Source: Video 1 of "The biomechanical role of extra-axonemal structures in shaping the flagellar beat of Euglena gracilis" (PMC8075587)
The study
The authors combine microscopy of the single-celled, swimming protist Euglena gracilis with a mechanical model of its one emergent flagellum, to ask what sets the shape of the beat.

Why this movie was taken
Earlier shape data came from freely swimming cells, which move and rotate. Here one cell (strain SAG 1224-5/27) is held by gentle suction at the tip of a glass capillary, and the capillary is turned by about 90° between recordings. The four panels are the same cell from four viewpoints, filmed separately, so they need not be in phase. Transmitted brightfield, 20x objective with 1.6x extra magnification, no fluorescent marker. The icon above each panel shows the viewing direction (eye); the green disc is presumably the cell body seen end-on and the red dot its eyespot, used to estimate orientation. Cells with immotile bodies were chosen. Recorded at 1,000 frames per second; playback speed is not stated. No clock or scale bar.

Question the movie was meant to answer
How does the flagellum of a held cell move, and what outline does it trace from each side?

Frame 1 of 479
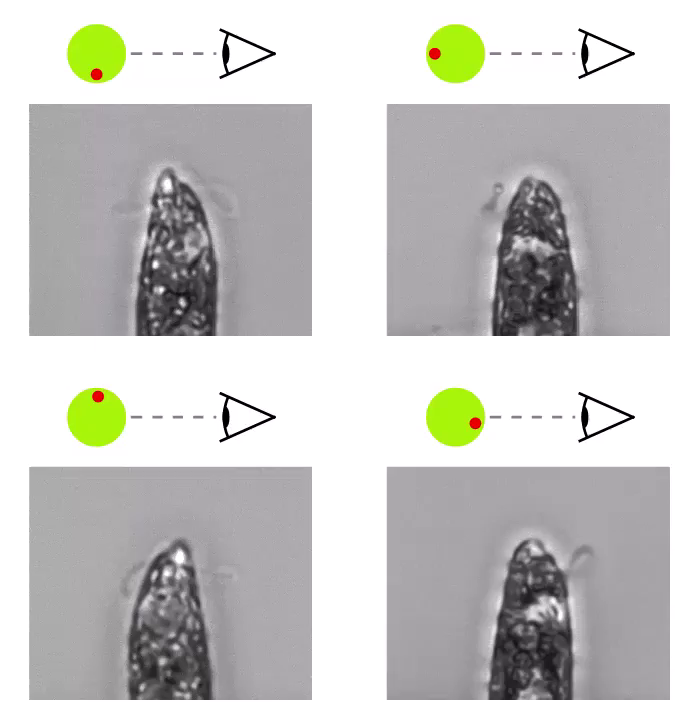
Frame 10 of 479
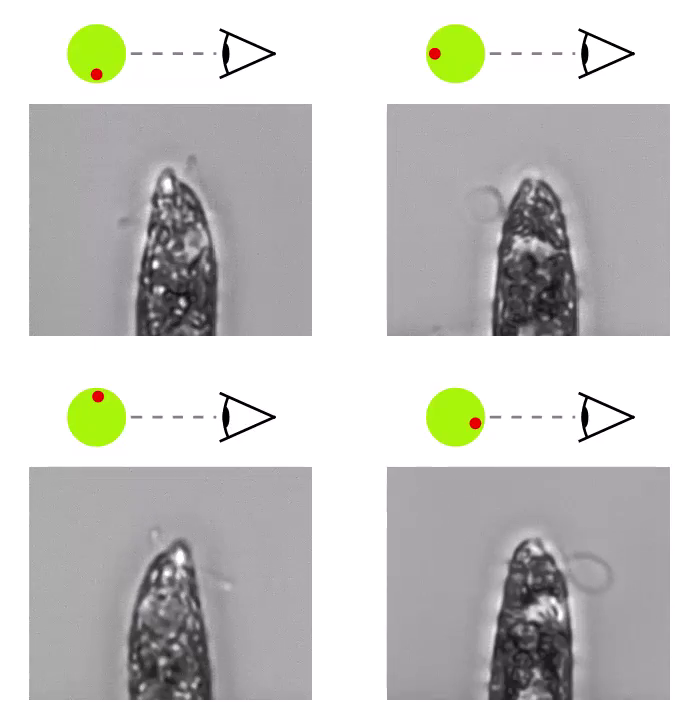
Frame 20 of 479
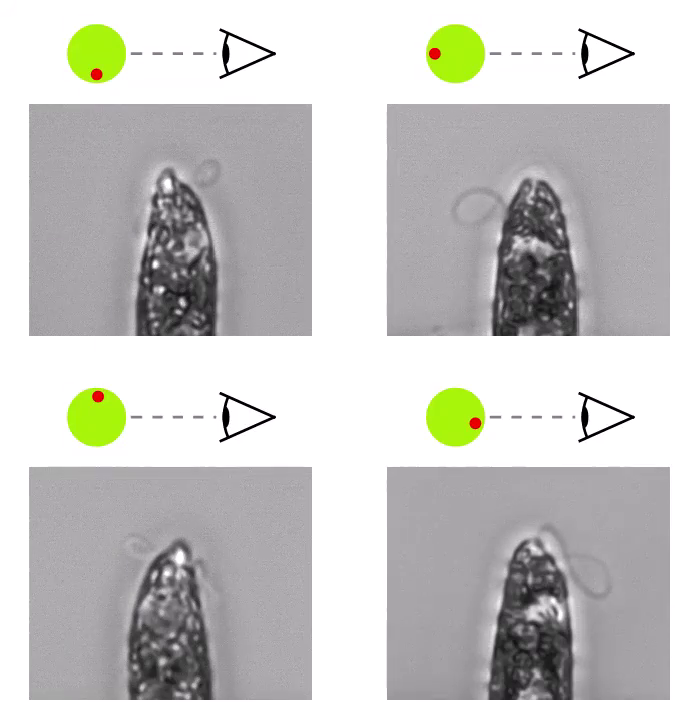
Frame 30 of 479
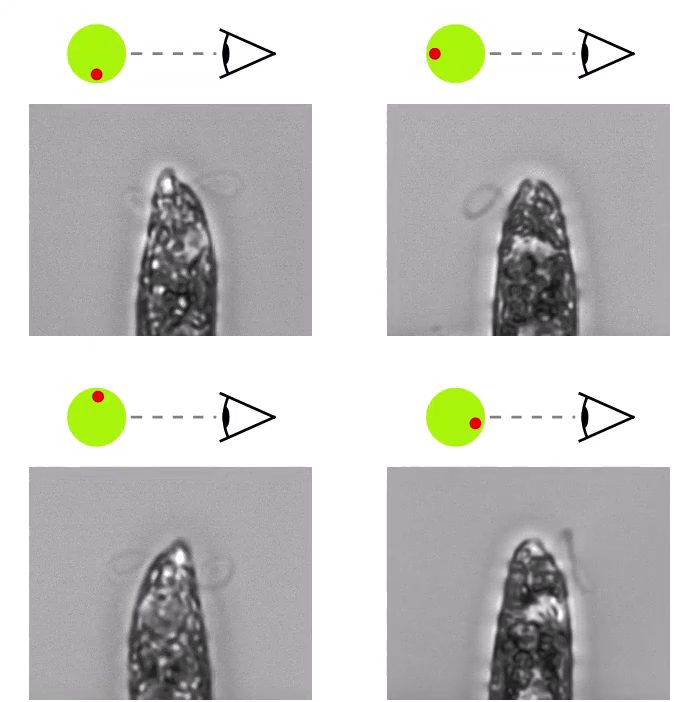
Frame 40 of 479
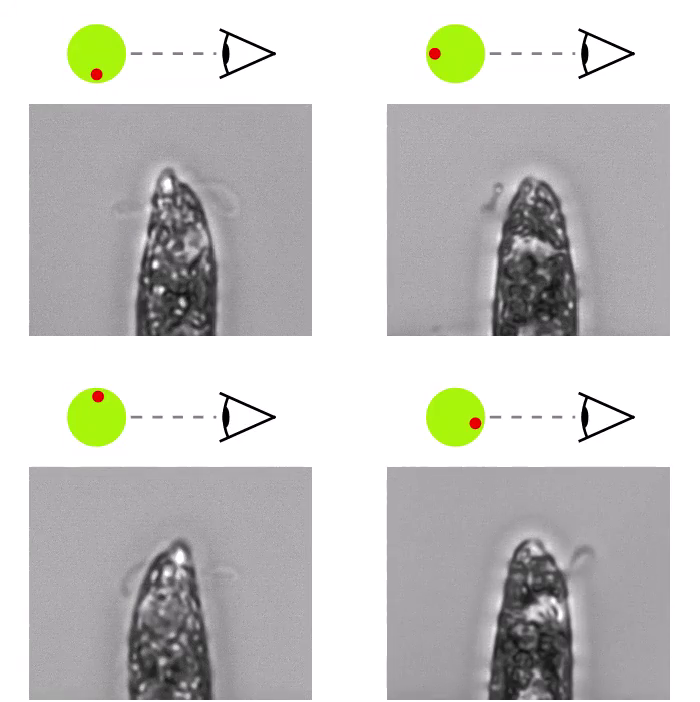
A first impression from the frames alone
The flagellum forms an S or figure-eight of two joined bends, which may mean twist of opposite sign along its length. Seen: in the lower right view an arc over the tip runs down into a loop of opposite curvature (frames 14-28, again at 96, 178, 259, 341 and 423 in the replay). In the left views there is a loop on each flank at once. Inference: a simple helix keeps one handedness of twist, whereas joined loops that look like a figure-eight suggest twist peaks of opposite sign. Established: a one-sided paraflagellar rod makes the flagellum mechanically asymmetric, so bending and twisting could be coupled. Projection alone could also produce an S, so the twist sign is not shown here.

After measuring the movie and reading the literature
Euglena's looping flagellum: already the paper's main point
The swimming whip of a held Euglena cell forms an arc joined to an opposite-turning loop on every beat, and the source paper already reports this and explains it as twist of alternating sign along the whip.

Euglena pulls itself along with one flagellum that carries a rod along one side of its axoneme. The first reader noticed that, in a cell held on a capillary, the flagellum looks like an arc joined to a loop turning the other way, and asked whether twist changes sign along its length.

First the limits. I could not measure the sign of twist in this cell. My 3D fit failed a recovery test: given a synthetic curve with twist of both signs, it preferred twist of one sign. Its results on the movie therefore count neither way. An automatic test of planarity also failed, missing loops that are plain by eye.

The shape itself is real. In the lower right view the arc runs into an oppositely curved loop, then collapses edge-on and opens again. Removing the still cell body shows arc, crossing and loop in the lower right, a rough mirror in the upper right, and a loop on each flank in both left views. All four views repeat every 40 file frames, and the frame-20 shape returns in 11 of 11 later beats, with correlation 0.64-0.69. Video 2, another recording of a held cell, shows the same outline.

The outline does not prove twist of both signs. A uniform helix never gave it in simulation, while a torsion dipole did in 76% of orientations. But with uneven curvature, twist of one sign produced it in 221 of 600 cases, against 288 of 600 for mixed signs. The reader's caution about projection was right.

The source paper answers the general question from other data. From a 3D reconstruction of free-swimming cells it plots torsion peaks of both signs travelling along the flagellum (Fig. 2c). It shows this very cell from these four sides and explains the looping outline as the projection of a 'torsion dipole' (Fig. 3). Its model gives alternating torsion when axoneme and rod are joined, and none for a bare axoneme driven in a plane (Figs 6, 7), although an axoneme with its own non-planar bend has some torsion without the rod. A commentary repeats the explanation.

So the observation is confirmed in one cell, and the interpretation is supported by the paper's free-swimming data, not by these pixels. It is the paper's central claim and leaves nothing new. Untested: signed torsion in held cells, and the effect of losing the rod in living Euglena. Nothing in this movie suggests that held cells differ from swimmers; I put about 5% on that.

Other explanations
1) Torsion of one sign with uneven curvature, the S made by projection. For: random one-sign curves gave an S joined to a closed loop in at least one of two orthogonal views in 221 of 600 cases, against 288 of 600 for mixed-sign curves; one-sign fits reached misfits of 56-62, close to free-sign fits at 42-61, though these fits carry no weight. Against: published free-swimming torsion has both signs. About 0.10. 
2) Uniform single-handed helix. Constant-torsion, constant-curvature helices gave S plus loop in the same view in 0 of 300 random orientations for each of two torsions, against 76% for a torsion dipole. About 0.01. 
3) A curve planar at each instant, with curvature of alternating sign and a plane that turns during the beat. My data do not exclude it rigorously: the four views were filmed separately, so open loops in crossed views need not be simultaneous, and the hole count that could have tested it within single frames failed. By eye one flank is a thin streak while the other is an open loop in the same frame (upper left, about frames 1-6), which argues against. The free-swimming reconstruction is non-planar. About 0.03. 
4) Image artefact or replayed frames: against it, recurrence without identity in 11 of 11 later beats, and Video 2. About 0.01.

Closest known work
Nearest, opened: PMC8075587 (source): same cell, same looping outline, same explanation by alternating torsion; differs only in that torsion is computed for free swimmers, not held cells. Nothing in the observation is left as new. PMC8075576 (eLife Insight by Wan, opened): summarises the rod-axoneme frustration behind the lasso beat; no new data. PMC5740643 (Rossi 2017, tried, not in the open collection): source of the 3D shapes, known here only through the source paper. PMC11588070 (Tsang 2024, passages read): held Euglena, two beat states measured by a beat angle; no signed torsion in those passages. PMC6737910 (passages read): Leishmania beat stays in a plane that can change over the beat; different organism. PMC3250385 (title and opening only): trypanosome rod as a spring; different organism.

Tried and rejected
A first projection test suggested that S plus loop uniquely marks a torsion dipole (0 of 300 for each constant-curvature one-sign model, including same-sign pairs). It failed once curvature varied (221 of 600 one-sign curves), so I withdrew it as proof. Phase alignment by the highest visible point was rough because masks break over the body. Two-view 3D fits (348 starts, five phase offsets) traced the images poorly in every sign class. I then ran the missing recovery test: for a synthetic dipole the best fit was all-positive (misfit 11.7) rather than free-sign (24.8), and for a synthetic one-sign curve free-sign (7.8) and all-positive (9.3) were nearly tied. The fit cannot tell the sign classes apart, so its results count neither for nor against. An automatic hole count meant to test planarity missed visible loops and was rejected. My earlier statement that crossed views rule out a planar beat was too strong, because the views are not simultaneous. The first frame-loading script failed on a missing module.

